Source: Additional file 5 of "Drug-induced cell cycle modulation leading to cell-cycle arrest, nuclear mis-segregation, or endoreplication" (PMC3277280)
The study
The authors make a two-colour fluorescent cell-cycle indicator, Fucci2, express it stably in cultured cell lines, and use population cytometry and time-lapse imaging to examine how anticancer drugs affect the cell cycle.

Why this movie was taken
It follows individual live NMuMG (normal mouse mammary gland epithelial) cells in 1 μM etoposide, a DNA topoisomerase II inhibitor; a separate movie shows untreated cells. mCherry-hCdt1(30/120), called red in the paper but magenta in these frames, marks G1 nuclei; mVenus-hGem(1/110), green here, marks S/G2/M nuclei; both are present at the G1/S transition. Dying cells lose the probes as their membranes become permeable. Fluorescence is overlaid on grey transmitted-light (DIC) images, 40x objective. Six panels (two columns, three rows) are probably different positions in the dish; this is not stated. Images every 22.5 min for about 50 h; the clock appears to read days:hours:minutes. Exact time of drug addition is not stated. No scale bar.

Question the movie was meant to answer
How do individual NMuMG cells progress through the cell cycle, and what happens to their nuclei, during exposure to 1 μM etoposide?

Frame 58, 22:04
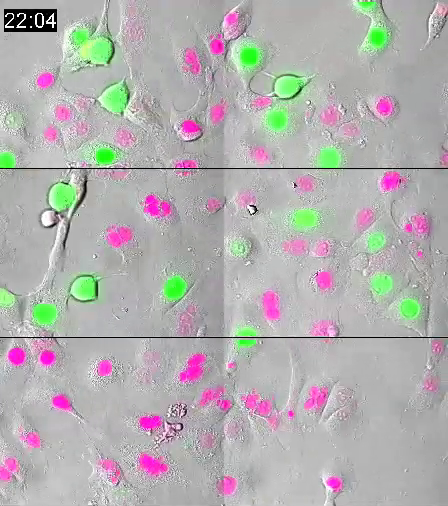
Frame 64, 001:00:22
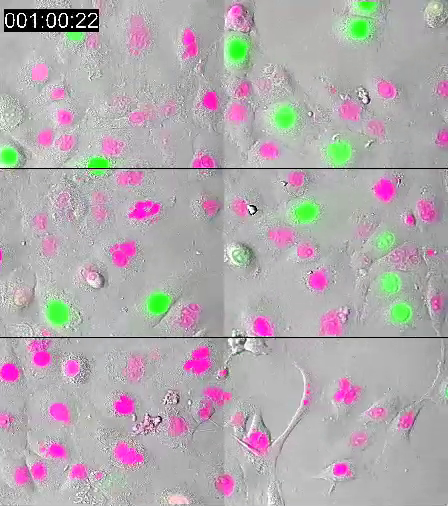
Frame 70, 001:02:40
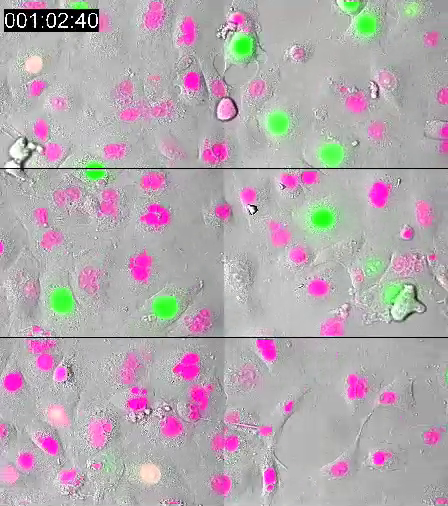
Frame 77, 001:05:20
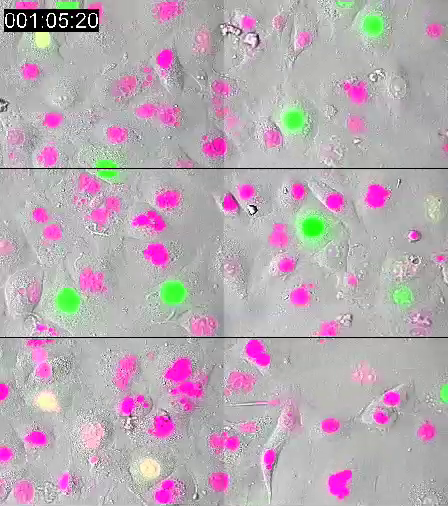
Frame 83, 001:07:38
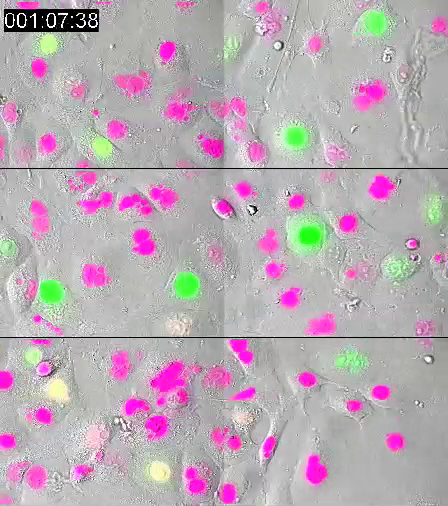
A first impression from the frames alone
Mitosis-like rounding, pinching and respreading from a Cdt1-positive cell without visible geminin. Seen: a still elongated cell has Cdt1 throughout its body at 001:01:31, is round with diffuse Cdt1 at 001:02:40-001:03:02, and by 001:04:34 has respread among several small Cdt1-positive bodies; my earlier note records two-lobed pinching. No geminin is obvious. Its likely precursor nucleus was already Cdt1-positive, but tracking is uncertain. Established: normal mitotic entry occurs with the geminin probe high. Inference: a cell that reset to a G1-like state, possibly with replicated DNA, may still enter mitosis, or the nucleus may have ruptured with reversible contraction. The background explains neither.

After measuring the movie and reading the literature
A G1-coloured cell rounds, pinches and fragments
In one film of etoposide-treated cells, one daughter cell kept its "G1" colour for about 14 hours, then spread that colour through the cell, rounded up, pinched into two lobes and flattened with several small nuclei, without visibly switching on the "S/G2/M" colour.

Fucci2 cells normally turn from magenta (Cdt1, G1) to green (geminin, S/G2/M) before dividing. Here one cell goes through a division-like sequence while magenta. The tests that would prove mitosis (chromatin, nuclear envelope, CDK1, DNA content) cannot be made on this film, and the untreated movie could not show whether the event is absent there.

What is seen holds. A compact magenta nucleus is present to frame 66. At 67 its Cdt1 spreads through a spindle-shaped cell; at 68-71 the cell is smooth, round and pink; at 72 it has two lobes; by 73 it is flat with about three Cdt1-positive bodies. Summed Cdt1 is about 10k before and when diffuse, 8-10k while round and 11k at the two-lobed stage.

The precursor can be followed. The nucleus tracks without a jump from frame 66 to 38. By eye it comes from a pair left by a green cell that rounded at frames 25-27, about 14 h before. It is therefore probably an ordinary daughter in G1, not a G2 cell that reset its colours, as the first reader suggested.

No visible geminin appears in 29 tracked frames, while a control cell crossing G1/S turns clearly green. Evidence against a clean G1 state: at frames 56-63 the hue dips as much as the control's first change, Cdt1 intensity falls, and nuclear area lies between the magenta and green medians. Weak geminin or early S phase is possible. The paper also shows some red nuclei with intermediate or 4C DNA at this dose.

My best reading, at about 55%, is a premature, failed mitosis. Nuclear rupture with contraction, and a missed S/G2, remain real rivals.

Among linked round-ups before frame 99, 16 were green and 2 pink; the other pink one kept its nucleus whole. So this is 1 cell, with 0 further cases in 4 other movies, and no rate or cause can be claimed.

The paper describes mis-segregation after a green phase. Fig 6C shows both daughters turning green after 11.7-13.5 h of red; Figs 3 and 5 and Additional file 10 do not show division from red. Premature mitosis in G1 cells is known when CDK1 is forced active. Seven searches found no match in unengineered etoposide-treated cells. What is left as new is a single example. Raw geminin images with DNA and lamin markers would decide.

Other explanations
(1) Interphase nuclear rupture with reversible contraction, or aborted apoptosis, about 22%. For: Cdt1 spreads before full rounding; many neighbours bleb and die. Against: smooth outline, sharp cleft, no blebs, cell respreads with several bodies; dying pink cells checked bleb and shrink. Untested: lamin or caspase marker.
(2) Real S/G2 with reporter failure or geminin below detection, about 20%. For: hue dip at 56-63, area up about 19%, red 4C nuclei exist at 1 uM. Against: the mother was bright green; summed Cdt1 stays roughly flat when S phase should destroy it. The sister stayed magenta while followed, so gives no reporter control.
(3) Mistracking, overlap, mosaic or codec artefact, about 3%. Against: continuous track, sharp DIC outline, neighbours separate.

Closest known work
Nearest: PMC3315497 (opened, passages): HeLa expressing constitutively active CDK1 give G1 daughters that enter premature M with spindles and low DNA content; its discussion cites mitosis with unreplicated genomes. Same kind of event; differs in engineered CDK1, molecular markers, no etoposide. 
PMC3277280 (source, opened): same drug, cells and outcome, but mitosis described after a green phase. 
PMC12316910 (opened, passages): G2 damage makes FUCCI RPE1 cells lose geminin and regain Cdt1 without mitosis, arresting in G1. 
PMC4926759 (opened, passages): arsenic and Fucci astrocytes; no matching event in the passages read. 
PMC7502055 (abstract only): fate of etoposide-induced micronuclei, HeLa-H2B-GFP, no cell-cycle colour. 
Left as new: one unengineered NMuMG cell in etoposide showing this sequence from a Cdt1-positive, geminin-undetected state.

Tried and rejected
Neighbour's nuclei mistaken for fragments: rejected. Pale pink as hidden strong geminin: rejected; trace geminin not excluded. Reset from G2 without division: disfavoured by the lineage, read by eye. More cases: in frames 1-98 the detector linked 16 green and 2 pink events; later pink objects checked look like dying cells or debris. Detector weak in S3, so absence in untreated cells unmeasured. First detector run returned no output. My earlier idea that several of the paper's mis-segregated red cells might arise this way is withdrawn: one cell cannot support it.

